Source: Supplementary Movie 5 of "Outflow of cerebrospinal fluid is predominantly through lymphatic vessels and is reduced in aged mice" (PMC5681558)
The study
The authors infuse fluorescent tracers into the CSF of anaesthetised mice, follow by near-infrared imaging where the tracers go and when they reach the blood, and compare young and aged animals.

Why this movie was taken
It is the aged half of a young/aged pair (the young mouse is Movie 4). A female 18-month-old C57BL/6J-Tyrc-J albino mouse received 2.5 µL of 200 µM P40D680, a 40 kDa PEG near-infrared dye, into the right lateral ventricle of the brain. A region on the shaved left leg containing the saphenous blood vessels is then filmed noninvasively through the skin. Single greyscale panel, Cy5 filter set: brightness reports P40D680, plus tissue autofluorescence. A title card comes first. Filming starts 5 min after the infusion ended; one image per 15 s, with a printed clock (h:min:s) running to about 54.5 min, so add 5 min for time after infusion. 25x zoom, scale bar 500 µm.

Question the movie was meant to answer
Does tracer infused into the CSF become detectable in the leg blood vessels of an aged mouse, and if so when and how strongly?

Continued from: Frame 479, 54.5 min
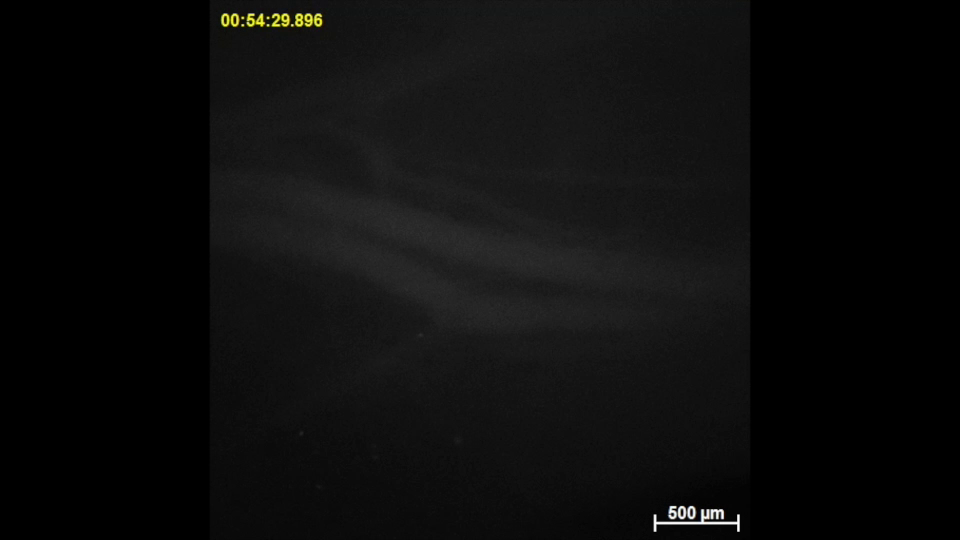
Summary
CSF made in the ventricles carries P40D680 toward its exits, and dye reaching venous blood circulates to the leg within seconds. The leg therefore reports, with little added delay, when enough dye has entered plasma to be detected. Times here come from the printed clock; add 5 min for time since infusion.

Over the first 20 min the aged mouse's saphenous vessels were indistinguishable from the glow of skin and muscle, which lost more than a third of its displayed brightness. From about 23 min a band along the vessels gained on the tissue beside it, and it was just discernible by 30 min. It resolved into two parallel vessels, probably artery and vein, at 32 to 33 min, which brightened along their visible length together, as expected for dye already mixed in plasma. Branches appeared from about 42 min. Brightening continued without a plateau to the end at 54.5 min, so delivery still exceeded loss. Tissue away from the vessels gained about 30% as much as the vessels, a share that stayed nearly constant and fits capillary plasma and scattered light better than progressive leakage. A lag and steepening climb fit lymphatic outflow, but slow transport within CSF could produce the same curve.

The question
Yes: tracer from the CSF becomes detectable in this aged mouse's leg vessels, faintly. The vessels are measurable from about 23 min, 28 min after infusion, and readily seen by eye at about 32 min, 37 min after infusion. At 54.5 min both main vessels and several branches stand out, but the main pair is only about one and a half times as bright on screen as the nearby tissue. In the young mouse of Movie 4, the same vessel-minus-tissue measure leaves its baseline at nearly the same time, 22 to 23 min, then climbs about three times as high by 52 min. In this pair the difference therefore lies more in the rate of rise than in the first arrival, and a slower rise by itself makes the vessels visible to the eye later. The display scaling of the two movies is unknown, the peak was not captured, and one mouse of each age cannot establish an effect of age or identify the exit route.

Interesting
1. The young and aged legs begin to gain tracer at similar times but climb at different rates. A shared transit time with a smaller flux in the aged mouse would explain this, as would different display scaling or less dye delivered. Confidence is moderate for the onsets and low for the cause. Timed blood sampling in several mice of each age would separate lag from rate. In other work, lymphatic collectors leading to the mandibular nodes filled before tracer was detectable in blood [PMC8004496]; imaging those nodes and blocking their inflow vessels in aged mice would test the route.

2. Tissue away from the vessels keeps a near-constant share, about 30%, of the vessel gain, and the strip between the main vessels gains about half. Most dye therefore probably stays in blood, with scattered light brightening the strip. Confidence is moderate, because plasma dye is low and slow leakage could be missed. Injecting P40D680 intravenously in young and aged mice, then following the tissue-to-vessel ratio, would test it.

3. Skin and muscle glow fades by about 30% in the first 10 min, before any vessel appears, and the legs in Movies 1 and 4 fade too. Bleaching of autofluorescence is the probable cause, though a change in local blood content or illumination is possible; confidence is moderate. Filming uninfused mice with continuous and intermittent illumination would test this and show how far fading delays apparent onset.

